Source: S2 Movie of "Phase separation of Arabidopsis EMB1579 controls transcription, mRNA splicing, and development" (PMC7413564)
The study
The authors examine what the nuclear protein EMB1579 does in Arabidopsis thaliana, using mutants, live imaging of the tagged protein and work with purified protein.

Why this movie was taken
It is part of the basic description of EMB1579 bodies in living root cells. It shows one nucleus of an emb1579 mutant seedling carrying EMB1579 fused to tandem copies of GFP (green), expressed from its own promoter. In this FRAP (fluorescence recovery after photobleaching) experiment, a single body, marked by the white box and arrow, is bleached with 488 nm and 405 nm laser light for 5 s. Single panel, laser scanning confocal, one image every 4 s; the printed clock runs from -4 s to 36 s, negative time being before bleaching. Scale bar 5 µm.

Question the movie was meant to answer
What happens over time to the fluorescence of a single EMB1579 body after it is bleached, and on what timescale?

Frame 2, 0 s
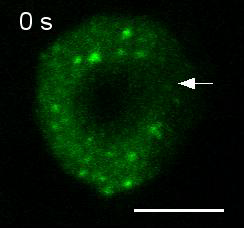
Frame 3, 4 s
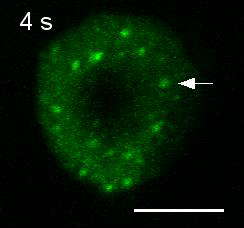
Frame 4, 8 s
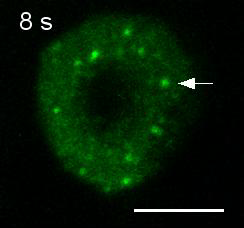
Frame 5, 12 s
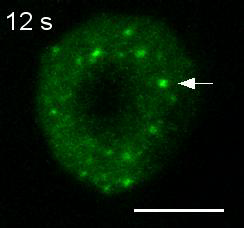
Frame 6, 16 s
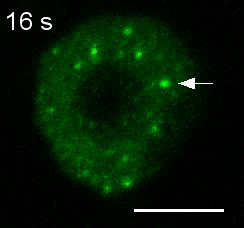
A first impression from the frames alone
The diffuse EMB1579 pool itself mixes slowly, so it may be transiently bound outside the bodies and may set the pace of body recovery. Seen: just after the bleach, a haze gradient spans most of the nucleus, dim around the bleached body and bright on the far side. It takes several frames to even out. My notes put the nearby haze half-time at 6-7 s, no shorter than that of the body (about 4-5 s). Established: an inert soluble protein usually crosses a nucleus of a few micrometres in about a second or less. Inference: non-body EMB1579 may be slowed by repeated contacts with RNA, chromatin or small unresolved assemblies, so the 'dilute' pool may not be free monomer. The body's recovery curve would then mostly report supply rather than exchange at the body. A 4 s step and a possible focus shift limit this.

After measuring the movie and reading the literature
EMB1579 outside the bodies also spreads slowly
In the one nucleus filmed, bleaching a single EMB1579 body also darkened the diffuse EMB1579 around it, and the nucleus took tens of seconds to even out, slower than expected for a free protein of that size, as already known for other splicing-related proteins.

The tests that would settle the cause are missing: no inert GFP control, no body-free bleach, no faster imaging, and only one bleached nucleus. Within that limit, the observation stands.

Bleaching one EMB1579 body also darkens the diffuse protein around it. In the first frame afterwards the haze keeps 36% of its brightness beside the body and 98% on the far side. The near haze then rises while the haze at 5-6 um falls from 93% to 69%, and total signal falls only about a tenth, so molecules cross the nucleus. Near haze recovers with a half-time of 4-5 s; the near/far difference takes 10-12 s. The unbleached S3 nucleus shows only slow, small drift, and the upper half of the nucleus, away from a retreating edge, gives the same answer.

Two models agree on an effective diffusion coefficient near 0.35-0.4 um2/s: two-dimensional diffusion in the real outline and a coarse three-dimensional model including the bleach. Values of 1 or more fit poorly. No fit is perfect, the first post-bleach profile alone allows up to 2, and a 20-30% fast fraction cannot be excluded. For a 260 kDa fusion, free plant GFP predicts about 3-7. Binding or small assemblies are the likely but untested cause.

The claim that supply sets the body's pace is half right for this body. It lags the adjacent haze in five of five measuring choices and needs its own step of about 3 s. Supply and exchange share the delay. Its ratio to the haze levels off by 12 s, but the pre-bleach body was clipped, so pool loss contributes to incomplete recovery without excluding an immobile fraction. Several unbleached bodies dimmed more than their surroundings, on unreliable tracks; this remains unexplained.

The paper plots only body intensity, describes no pool correction, and reports 7.4 s in cells against 2.61 s in vitro. Fig 2F shows the dimmed haze without comment. A reviewer noticed the slower recovery in cells; the reply read does not mention supply.

Slow, binding-retarded nuclear pools are well known. The nearest case is Arabidopsis U1-70K, at 0.80 um2/s where about 10 was expected; human splicing proteins and plant FCA particles are similar. What is left as new is a value for EMB1579 in one nucleus and a caution for reading Fig 2G.

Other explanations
1. Ordinary diffusion of a large disordered 260 kDa fusion, no binding. For: low root GFP reference and disorder could give 1.5-3 (assumption). Against: D=1 or more fits poorly in 2D and 3D. 20-25%.
2. Focus shift or rotation. For: lower-right edge retreats from about 16 s; S3 drifts slowly by up to 15%. Against: gradient centred on the bleached spot from 0 s, same in the upper half. 4%.
3. Reversible dark GFP. For: 405 nm light used; could add to early near-spot recovery. Against: cannot lower the far haze from 0.93 to 0.69 while the total falls about 10%. 5% as main cause.
4. Wide bleach from scattered or out-of-focus light. Helps set the starting width (best 3D spot 1.2 um) but not the slow relaxation. Contributor.
5. Body recovery purely supply-limited. Against: body lags adjacent haze in 5 of 5 choices. For: haze at the body surface is not resolved. 15%.
6. Mixed pool: slow majority plus 20-30% fast. Fits as well as one pool; not distinguished.

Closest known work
PMC2278372 (passages opened), nearest: Arabidopsis U1-70K-GFP, nucleoplasmic effective D 0.80 um2/s against about 10 expected free and 15 for GFP, described as retarded by binding. Same: plant spliceosomal protein, slow diffuse pool plus bodies. Differs: protoplasts, dedicated nucleoplasm FRAP, other protein. Left as new: only the EMB1579 value in one root nucleus and its bearing on Fig 2G.
PMC2041977 (passages opened): human splicing proteins 0.70-1.84 um2/s, transient binding.
PMC11962161 (passages opened): plant FCA particles 0.27-0.54 um2/s by tracking.
PMC13645380 (passages opened): theory separating dilute-phase supply, interface and interior limits in condensate FRAP.
PMC4946880 (passages opened): free GFP in Arabidopsis root 6.33 um2/s.
PMC2660426 (passages opened): inert GFP trimer/tetramer 20-24 um2/s on average, human nuclei.
PMC8580480 (abstract only): condensate FRAP theory.

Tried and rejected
Radial profile with wrong centre, redone. Pixel-wise diffusion fit ran to its upper bound in most settings (0.36-0.46 in the weighted 8 s fits): empty pixels and noise entered the start image; replaced by radial fits. Unbleached bodies as a second exchange test: tracks jumped between spots; several distant bodies ended at 0.4-0.6 of their start while adjacent haze kept about 0.7-0.8, which does not fit simple body-haze equilibrium and is unexplained (focus, tracking or real). My first statement that the fast fraction is small was withdrawn, as was the claim that full return of the body rules out an immobile fraction (clipping).

